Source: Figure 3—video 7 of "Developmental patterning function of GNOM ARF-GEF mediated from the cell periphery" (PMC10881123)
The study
The authors examine where in the cell GNOM (GN), a regulator of ARF small GTPases needed for plant developmental patterning, is located and which trafficking processes depend on it, using live imaging, mutants and comparison with its homologue GNL1.

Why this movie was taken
It is part of a test of clathrin-mediated endocytosis in plants lacking GN. The seedling is a gn-s knockout (T-DNA line SALK_103014), grown in the dark; the epidermis of its middle region, corresponding to the hypocotyl, is filmed. The marker is TPLATE-GFP (LAT52 promoter), a component of clathrin-coated pits at the plasma membrane, shown in greyscale. A separate movie shows the same marker in wild type. Imaging is by TIRF microscopy, which shows fluorescence at and just beneath the cell surface. Single panel, single channel; 100 frames at 1 s intervals, printed clock 00:01 to 01:40 (min:s). Scale bar 10 µm.

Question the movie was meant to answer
In a seedling without GN, how densely are TPLATE-GFP foci distributed at the plasma membrane, and how long do individual foci last?

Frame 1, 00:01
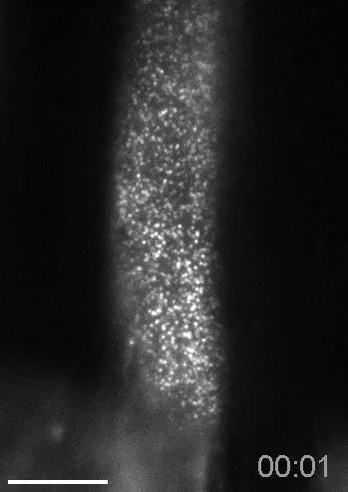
An epidermal cell lacking GNOM still assembles the machinery of clathrin-mediated endocytosis at its surface, since TPLATE-GFP is gathered into a dense field of discrete foci, roughly 0.9 per square micrometre, along the exposed face of this one elongated cell, a strip roughly 10 µm wide. TPLATE belongs to a plant adaptor complex which, from other work, is recruited to forming coated pits, binds lipid and cargo, and helps bend the membrane. Each focus is therefore read as a forming coated pit, which normally builds up over seconds and persists for some tens of seconds; TPLATE then leaves around vesicle release, usually before the clathrin coat is lost (PMC8691179).

GNOM activates ARF GTPases by promoting GDP-for-GTP exchange. If pit formation depended on it, the knockout could have sparse foci, a diffuse cytosolic marker, or pits that stall or abort. The first two are not apparent here: puncta are numerous and closely packed, over a weaker haze that probably combines unrecruited TPLATE with out-of-focus light. Whether density is fully normal needs the wild-type comparison. The brighter puncta in the lower half may reflect closer contact with the coverslip rather than more TPLATE per pit. One frame cannot give lifetimes; the coming seconds test whether these pits turn over.

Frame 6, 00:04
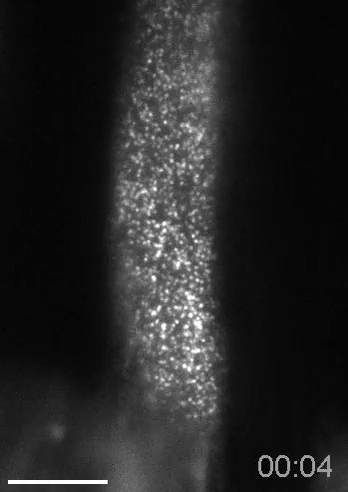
TPLATE stays concentrated at the plasma membrane over these three seconds, as expected if most pits need longer than this to mature. Groups of foci in the lower half, including a close pair and a short chain running along the cell's long axis, remain recognisable in nearly the same places, so these assemblies probably sit on a fairly fixed patch of cortex rather than drifting like free cytoplasmic vesicles.

Within that arrangement individual foci do change: one near the chain brightens early and is still there at 00:04, possibly recruiting more TPLATE, while an isolated spot at the cell's edge is lost after the first second. The loss could be a pit finishing or aborting, or a structure leaving the shallow TIRF field. Neighbouring foci overlap and flicker, so I would not count either as a complete pit lifetime. Overall density looks unchanged, and three seconds is too short to tell stalled pits from ones still maturing.

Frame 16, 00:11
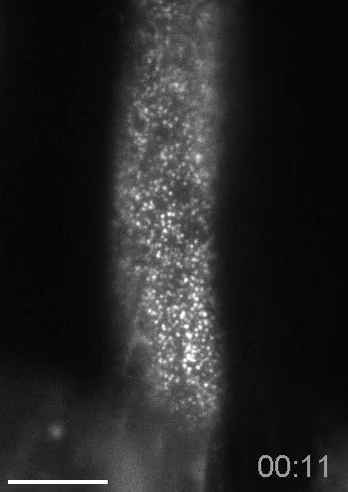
TPLATE stays anchored in part of the field over these seven seconds while many sites turn over. Roughly a third of the foci present at 00:04 still have a focus in the same place at 00:11, about four times what chance overlap would give, so the pits are fixed in the cortex but many have gained or lost TPLATE. A bright close group near mid-cell stands out by 00:05, stays nearly in place until 00:09, and is no longer prominent at 00:11. That is compatible with TPLATE leaving one or more pits, but an unresolved cluster gives no single lifetime.

Some of the change is not endocytosis. At 00:09 foci blur in the cell's lower part just as they become sharpest in the upper part, and from 00:10 the upper part turns hazy while the lower part recovers only partly. An out-of-focus body outside the cell changes brightness at the same two moments, so the focal plane moved. Foci-poor gaps near one edge at mid-cell may be organelles pushing marker-bearing cytoplasm aside, or membrane lifting locally.

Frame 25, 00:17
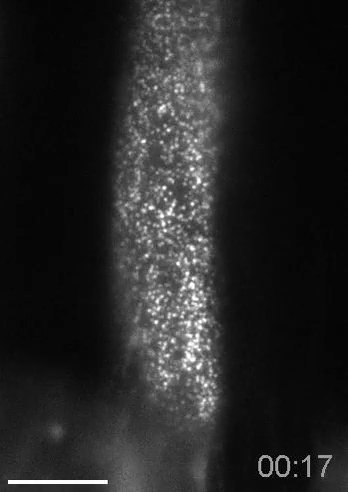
TPLATE assemblies hold their positions in parts of this GNOM-less cell over these six seconds, as expected of pits anchored in the membrane and maturing over tens of seconds. About half the foci at 00:11 still have a focus in place at 00:17. A small mid-cell chain of foci and a tight cluster near the cell's lower end remain recognisable, although foci within them brighten and fade. In the lower half, TPLATE builds up at one site around 00:13 into a large bright spot, possibly more than one pit, which is still there at 00:17. Persistence this short is compatible with normal maturation and with slowed pits, so it does not separate them.

Many more foci resolve along the upper half by 00:17, where haze lay before. They sharpen in a single step at 00:15, when the out-of-focus body outside the cell also changes, so this is the focal plane moving back rather than a burst of pit initiation. The foci-poor gaps at mid-cell narrow but do not vanish, so an underlying organelle or local membrane lifting both remain possible. The increase should not be read as higher pit density.

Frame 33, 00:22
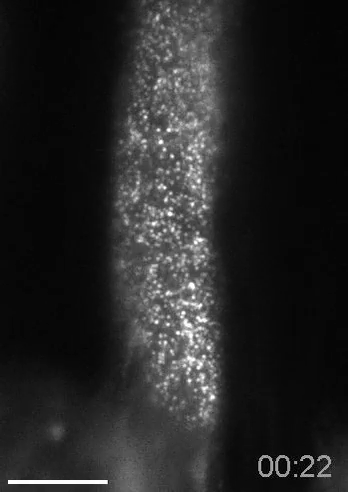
TPLATE remains at some sites throughout these five seconds while leaving or dimming at others, so pits in this GNOM-less cell are not changing in step. A bright focus in the lower half keeps the same position from 00:17 to 00:22, even as its neighbours change, and another near the cell's edge at mid-cell also holds its place. This is what membrane-anchored pits at different stages of assembly should look like.

The mid-cell chain I followed earlier has lost its form by 00:19, whereas a focus close by becomes prominent then and is still there at 00:22. That is compatible with TPLATE dispersing from older pits and being recruited to a newer one, though crowding and shifts in membrane depth could mimic both. Some lower foci smear into short streaks at 00:22, probably from slight movement rather than elongated pits. Foci stay numerous overall, but no complete pit lifetime can yet be read.

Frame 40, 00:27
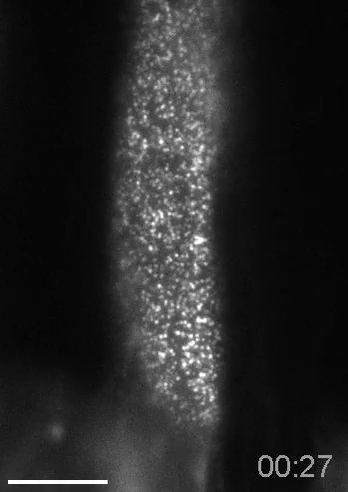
TPLATE appears to be building up at one site and leaving another, so pits in this GNOM-less cell still look out of step. The group at the mid-cell edge that I noted earlier keeps its place through all five seconds and becomes a compact, bright wedge at 00:27, with the whole patch clearly brighter than at the start of the interval. That could mean further TPLATE recruitment, but the shape suggests several neighbouring pits too close to resolve.

The bright lower-half focus that has stood out since about 00:13 stays bright to 00:24, then weakens to a much smaller spot by 00:27 without vanishing. TPLATE dispersing from one or more of the pits there would do this. Its bright phase therefore lasted about twelve seconds, but the spot is large enough to hold two pits, so this is not a clean lifetime.

Small foci-poor patches of a micrometre or so persist in the upper mid-cell, and another is clear at 00:26 and 00:27, probably from organelles beneath the membrane or local lifting. Foci remain numerous elsewhere.

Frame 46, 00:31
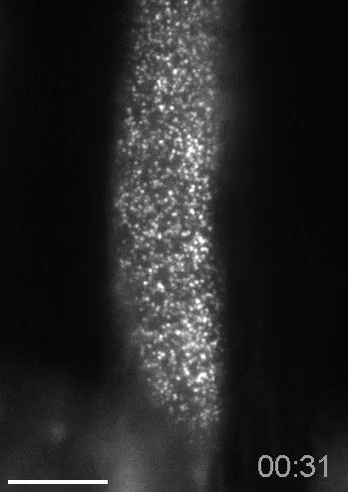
Individual TPLATE assemblies in this GNOM-less cell stay put while their surroundings change, as expected of membrane-anchored pits. A well-separated focus at mid-cell, which came up at 00:26, keeps its position and stays distinct in every second from 00:27 to 00:31. TPLATE also builds up cleanly at a fixed site in the lower half: a spot barely visible at 00:25 strengthens steadily until 00:30, the clearest recruitment so far. Further down, another focus holds its place and looks like a brighter, close pair by 00:31, which could be TPLATE recruitment or a neighbouring pit appearing beside it.

The bright wedge at the mid-cell edge lasts through 00:29 and then loosens into a less compact group that still has bright foci. Its members may be losing TPLATE at different times.

Foci-poor patches in the upper mid-cell partly fill, while others open around the lower pair. Such quick shifts fit moving organelles or local lifting better than stable pit-free membrane. The upper half sharpens abruptly at 00:31, when the out-of-focus body outside the cell dims, so a shift in focus rather than new pits explains it.

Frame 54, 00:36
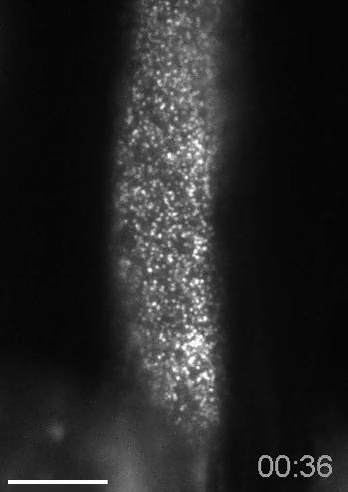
TPLATE is held at one pit site and seems to leave another in this GNOM-less cell. In the lower half, the focus whose build-up ended around 00:30 keeps its position and stays at roughly the same brightness through 00:36, as one of the brightest isolated spots. Such a plateau after a rise is what a membrane-anchored pit would show once its adaptor is loaded. A second, brighter focus further down holds its place to 00:35 and no longer stands out at 00:36. The close pair noted at 00:31 is gone by 00:33, so that brightening was short-lived. The isolated mid-cell focus followed since 00:26 is also still in place, though dimmer after 00:31.

The mid-cell edge group thins to a loose row beside a foci-poor gap, while the gap near the lost pair largely fills by 00:34, again fitting shifting organelles or membrane lifting. The upper part is sharpest at 00:32 and softer from 00:33, in step with the out-of-focus body outside the cell, so focus explains the renewed haze along one edge. The intense lower cluster at 00:36 may partly reflect closer contact rather than a burst of new pits.

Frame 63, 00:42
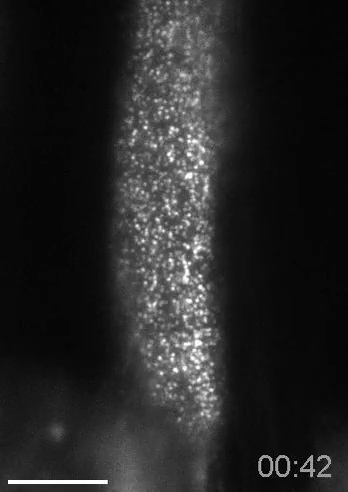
TPLATE leaves the well-separated lower-half site abruptly, completing one pit-like event in this GNOM-less cell. The focus holds its position and stays bright through 00:39, is weaker but distinct at 00:40, and is absent at 00:41. Counted from its first appearance at about 00:25, it rose for some five seconds, held a plateau for about ten and was lost within about a second, roughly sixteen seconds in all. That is the shape expected of a pit that matures and then finishes, though TPLATE alone cannot show scission or exclude an abort. The isolated mid-cell focus that came up at 00:26 is likewise lost at 00:38, after about twelve seconds.

Foci also line up briefly: a short row at mid-cell shows from 00:37 to 00:39, and another, lower down beside a newly opened foci-poor gap, stands out at 00:42. These are probably neighbouring pits crowded together, perhaps around an organelle.

The intense lower cluster persists to 00:41 and looks looser at 00:42, when horizontal smearing there makes turnover hard to judge. The upper edge stays hazy, but foci remain dense overall.

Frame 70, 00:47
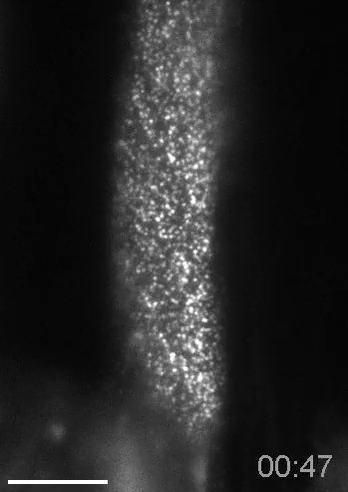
TPLATE in this GNOM-less cell remains at one crowded site for several seconds while becoming concentrated at another, so pits continue to change out of step. The row of foci I noted at 00:42 keeps its place and linear form through 00:45, then loosens into a broader group by 00:46 and 00:47. It was therefore more than a one-second alignment. It is probably several anchored pits gaining and losing TPLATE at different times, though crowding prevents a lifetime being assigned to any one.

Higher up, at mid-cell, a compact focus appears at 00:42, brightens to about 00:46 and holds the same position to 00:47. TPLATE recruitment to a maturing pit would explain this; faint neighbouring signal just before leaves its start uncertain by a second or two.

Near the cell's lower flank, foci form a loop around a small poor patch at 00:46 and 00:47, perhaps outlining an organelle pressed against the cortex. The field stays densely occupied overall, with no sign of pit assembly ceasing.

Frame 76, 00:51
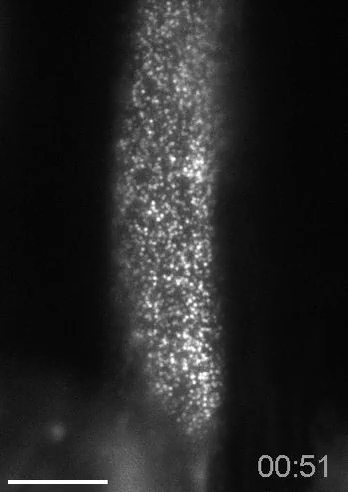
TPLATE stays at one mid-cell site long enough to extend an earlier observation. The compact focus that came up at 00:42 keeps its position and most of its brightness through 00:51, so if it is one pit it has lasted about ten seconds so far. A second focus, a few micrometres nearer the cell's lower end, also appears to hold its place throughout. Such fixed sites are expected of pits anchored in the membrane, though crowding could hide one pit replacing another.

Nearby sites change out of step. A bright group along the mid-cell flank persists through 00:50 and is less prominent at 00:51, while foci just above it gather into a bright cluster over the last two seconds. TPLATE leaving some pits and joining others could explain this. However, foci-poor gaps open beside the new cluster and across the cell at 00:51, so organelle movement or altered membrane contact probably contributes. Foci remain dense without GNOM.

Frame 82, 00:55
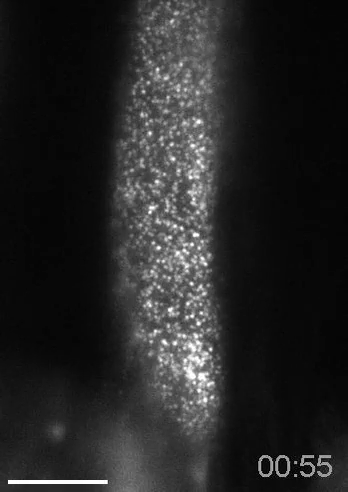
TPLATE leaves one followed mid-cell site while staying at others in this GNOM-less cell. The compact focus that came up at 00:42 is still distinct at 00:54 and dissolves into diffuse neighbouring signal at 00:55, giving a rise, bright phase and loss of about thirteen seconds if it is one pit. Near the cell's lower end, a focus on the inner side of the bright lower cluster is distinct by 00:52 and appears to hold its position through 00:55, as expected of a membrane-anchored assembly. By contrast, an elongated bright spot at mid-cell shows at 00:53 and 00:54 and is gone at 00:55; it is probably two unresolved pits or brief flicker.

The bright mid-cell flank cluster that formed by 00:51 loosens from about 00:53 and is no longer compact at 00:55, so TPLATE may be leaving its members at different times. The foci-poor gap across the cell from it largely fills, again fitting a moving organelle or local lifting. The lower cluster brightens by about a tenth, through more TPLATE, closer contact or both, while the cell's tip stays as sharply resolved as before. Foci stay dense overall.

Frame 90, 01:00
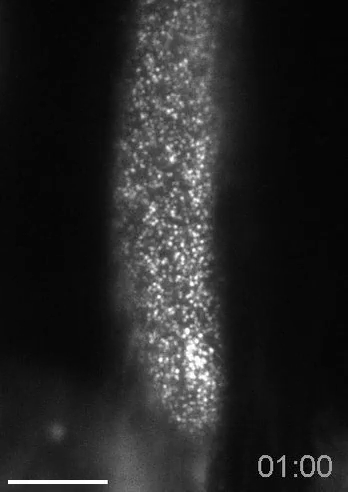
TPLATE assembles and disperses out of step at neighbouring sites in this GNOM-less cell. A compact focus in the lower half stands out by 00:57, keeps its place through 00:59 and is no longer prominent at 01:00. TPLATE leaving a finished or aborted pit could explain this, but crowding hides the start, so those few seconds are not a lifetime. Higher up, an elongated spot is bright at 00:58 and still occupies the same site at 01:00, probably as two or more unresolved pits.

The bright lower cluster becomes most compact around 00:58, then opens into more separable foci by 01:00. One focus on its outer flank appears to hold its position throughout, as expected of a membrane-anchored pit, while its neighbours change. Foci at the cell's tip stay resolved to about the same degree from second to second, so membrane contact there is steady and the changes in the cluster are probably mostly local. Foci remain dense overall.

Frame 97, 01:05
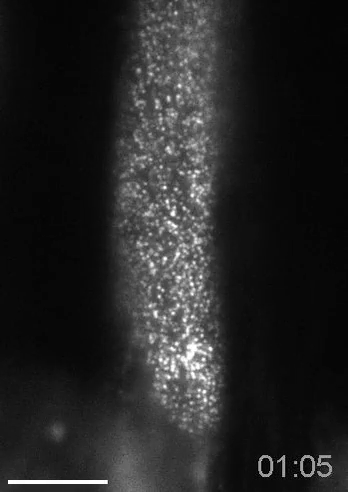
TPLATE stays abundant at the surface of this GNOM-less cell over these five seconds, and turnover continues at its usual pace: nearly half the foci at 01:00 still have a focus in the same place at 01:05, about five times what chance overlap would give, while the rest have been lost or newly formed. Most of the persistent ones sit in crowds, so few can be followed by eye.

The bright lower cluster, which I described as opening into separable foci, remains a group of distinct spots through 01:03. At 01:04 its upper part merges into a compact patch, which is more irregular and streaky by 01:05. Several neighbouring pits recruiting TPLATE together could do this, but crowding and slight movement of the membrane are at least as likely, so I would not call it one large pit.

Lower in the cell, a short streak at 01:05 is probably neighbouring foci blurred together. Small foci-poor patches in mid-cell shift from second to second, again fitting organelle movement or local lifting. The upper cell is only slightly dimmer and hazier by 01:05, which probably reflects poorer membrane contact rather than fewer pits.

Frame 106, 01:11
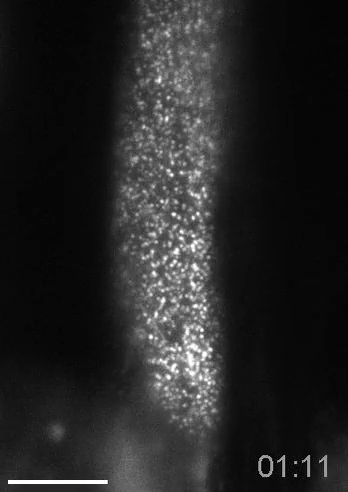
TPLATE holds at one pit site while membrane around it changes, giving this GNOM-less cell one of its better-followed assemblies. A focus in the lower half, toward the flank opposite the bright cluster, is already distinct at 01:05 and keeps its position through 01:11, when a short streak lies beside it. TPLATE signal flickers at that spot from about 00:59 and becomes steady by 01:04, so if it is one pit it has lasted at least seven seconds and perhaps twelve, as expected of a membrane-anchored assembly.

Just above the bright lower cluster, a foci-poor gap opens by 01:07, with a row of foci along its lower border, and changes shape without closing by 01:11. It outlasts the one-second shifts seen elsewhere, so a larger organelle pressed beneath the cortex or a local fold is plausible; pits need not have stopped forming there. The cluster itself stays bright throughout and resolves into several foci by 01:11, supporting a crowd of pits rather than one large one. Foci stay dense, despite haze along one upper flank.

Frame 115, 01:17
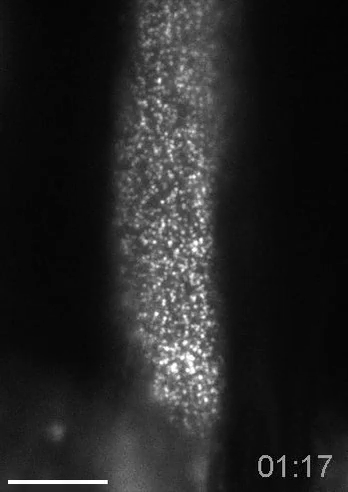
TPLATE stays at one anchored site in this GNOM-less cell long enough to extend my last observation. The focus on the flank opposite the bright cluster keeps its position through 01:17. It looks largest and slightly elongated at 01:13, then becomes rounder but stays almost as bright. If it is the pit that became steady at 01:04, it has lasted about fourteen seconds, though one pit replacing another at that spot cannot be excluded. The streak beside it is gone by 01:13, so it was probably a brief alignment or movement.

Nearer mid-cell, another site brightens around 01:10, peaks around 01:14, weakens from 01:15 and no longer stands out by 01:17, as expected if TPLATE accumulates and then leaves, although fainter signal remains there.

The gap above the lower cluster loses its sharp outline by 01:13 and largely fills with foci by 01:17. A passing organelle or temporary lifting therefore fits better than lasting pit-free membrane. Foci remain dense.

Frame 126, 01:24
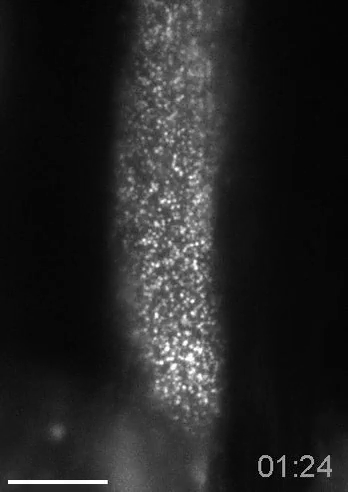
TPLATE remains at one anchored site and builds up at another, so pits in this GNOM-less cell still differ in timing. The focus on the flank opposite the bright cluster, steady since 01:04, dims a little around 01:19 and 01:20 but never leaves its place through 01:24; the dip is no deeper than the flicker seen there at other seconds. If it is one pit, its minimum duration is now about twenty seconds, within the tens of seconds I gave for normal maturation, although crowding cannot rule out a second pit replacing the first.

Higher on that flank, a close pair of foci forms. Its outer member rises from about 01:16, is very bright from 01:19 to 01:23, and is slightly dimmer but still prominent at 01:24, as expected of a pit that loads TPLATE and then holds it. The lower cluster is most compact around 01:19 to 01:21, then loosens into separate foci.

Along the upper flank, haze with a faint curved outline appears by 01:23, probably from an underlying organelle or lifting membrane rather than loss of pits.

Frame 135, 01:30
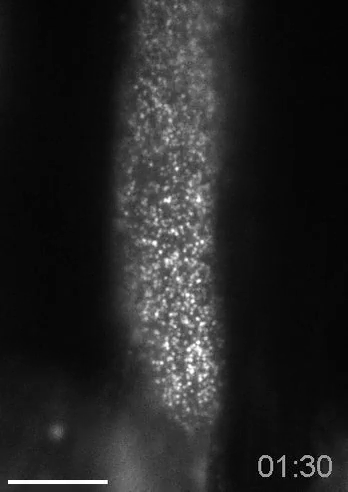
TPLATE persists at several anchored sites while its level at each changes independently, so the GNOM-less cell still shows a mosaic of pits at different stages. On the mid-cell flank opposite the bright lower cluster, the outer member of the pair I described holds its place from 01:24 to 01:30 but drops to about half its brightness around 01:27 before partly recovering, which could be TPLATE leaving and returning or one pit replacing another. A focus just inside it becomes prominent at 01:26 and remains bright to 01:30, as expected if a neighbouring pit recruits TPLATE. Straight across the cell another focus also stays put, giving about six seconds as a minimum.

Lower on the first flank, the focus steady since 01:04 is still distinct. If it is one pit, it has lasted about twenty-six seconds, still compatible with normal maturation.

A thin line crosses the opposite flank at 01:28 and 01:29, and a foci-poor notch lies lower on that flank at 01:30, probably from a cytoplasmic strand, organelle or membrane fold. The lower cluster loosens into separate foci, while the cell's uppermost part becomes hazier, probably through poorer membrane contact.

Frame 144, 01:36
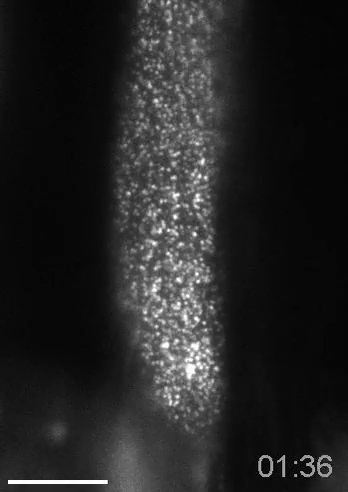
TPLATE leaves one of two neighbouring pits on the mid-cell flank of this GNOM-less cell and stays at the other. The two foci I described at 01:30 join into a short bright bar by 01:32, which keeps its place through 01:34. The outer end then drops at 01:35 and is gone by 01:36, while the inner focus remains as a separate spot, so the bar breaks up because only one site loses its TPLATE. The outer site had been occupied since about 01:16, some nineteen seconds with both ends visible, though its dip around 01:27 may hide a replacement. The inner one has lasted at least eleven seconds since it became prominent at 01:26.

Foci across the upper cell sharpen abruptly at 01:33, just as an out-of-focus body outside the cell dims, so a change in focus, not new pit initiation, explains the gain, and much of the earlier upper haze was probably defocus too. The lower cluster gathers into a very bright compact patch by 01:35, still present at 01:36, probably crowded pits pressed closer to the coverslip, perhaps with further TPLATE recruitment.

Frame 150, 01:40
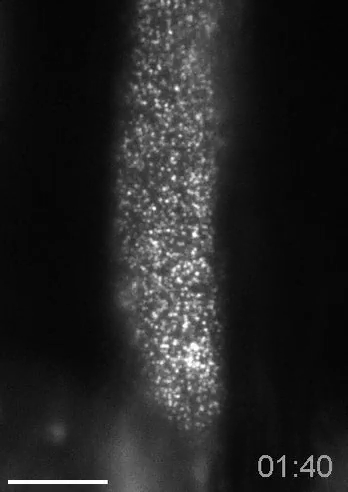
TPLATE is still held at anchored sites as the recording ends, so this GNOM-less cell continues to support pit assembly. The inner focus left from the mid-cell flank bar keeps its place to 01:40, at least fifteen seconds after it became prominent. A bright focus across from the lower cluster also stays put from 01:36 to 01:39 and looks broader at 01:40, probably as more than one pit; one last second cannot show whether TPLATE is leaving. The compact core of the lower cluster loosens while the cluster stays bright, again suggesting crowded pits.

By 01:40, foci-poor bands open around a rounded group of foci in the lower half, and a faint line runs just below it, probably a cytoplasmic strand, organelle or membrane fold displacing marker or lifting the cortex.

Over 100 seconds, foci stay near 0.9 per square micrometre and sites keep gaining and losing TPLATE, arguing against a general block of recruitment or wholesale stalling. Subtler changes in density or lifetime need more cells and comparison with wild type, and TPLATE alone does not show cargo uptake.

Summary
Clathrin-mediated endocytosis takes up membrane and cargo through coated pits. From other work, TPLATE is recruited to forming pits, helps bend the membrane, and leaves around vesicle release, usually before clathrin (PMC8691179). In this GNOM-less epidermal cell, TPLATE-GFP is recruited into closely packed foci from 00:01 to 01:40. Over five seconds about half of the foci keep their place, far more than chance overlap, while the rest appear or vanish, as expected of membrane-anchored pits at different stages. One focus rises from 00:25, holds a plateau from 00:30 and is lost between 00:40 and 00:41. On the mid-cell flank two foci form a bright bar by 01:32; its outer member is lost by 01:36 while the inner one stays to the end.

Foci-poor gaps open and fill within seconds, probably from moving organelles or local membrane lifting. Abrupt haze and sharpening at 00:09 to 00:10, 00:15, 00:31 to 00:33 and 01:33 coincide with brightness steps in an out-of-focus body outside the cell, so they are shifts of focus, not waves of pit formation. The movie shows TPLATE recruitment, not cargo uptake or scission.

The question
Density: about 0.9 foci per square micrometre throughout, with a median spacing of about 0.65 µm to the nearest neighbour and no sustained decline. The wild-type movie counted the same way gives about the same, 0.9 per square micrometre and 0.7 µm. Overlapping foci make both counts approximate.

Lifetime: sites with both ends visible last about 12 s (00:26 to 00:37), 16 s (00:25 to 00:40), 13 s (00:42 to 00:54) and 19 s (01:16 to 01:34, with a dip that may hide a replacement); another site stays occupied for about thirty seconds from 01:04. These are hand-picked and do not give a mean, because automatic tracks in so dense a field are barely longer than those from time-shuffled frames. The pattern of foci loses half its similarity in about 9 s here and about 7 s in the wild-type movie, so turnover is of the same order. One cell each, with the wild type dimmer and bleaching, cannot support a small difference. The movies thus argue against a gross loss of pits or wholesale stalling without GNOM; subtler effects need more cells.

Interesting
1. The brightest foci crowd repeatedly near the cell's lower end, especially from 00:36 to 01:40. Resolved foci are no denser there than at mid-cell, so closer coverslip contact or more TPLATE per site fits better than a hotspot of pit initiation, although merged foci could hide extra pits; confidence is low. A uniform plasma-membrane marker imaged alongside TPLATE would correct for contact.

2. Foci-poor gaps form and refill, for example from 01:07 to 01:17. Organelles or cytoplasmic strands may briefly press on the cortex and exclude marker, or the membrane may lift. I am confident the gaps are transient, but not of their cause. Organelle and membrane markers, and actin depolymerisation to stop streaming, would separate these.

3. Foci sometimes form rows or loops, as at 00:42 to 00:45 and 00:46 to 00:47. Cortical cytoskeleton or organelle borders might position pits, but chance alignment in so dense a field is a strong alternative; confidence is low. Co-imaging microtubules and actin, with comparison against randomised positions, would test this.

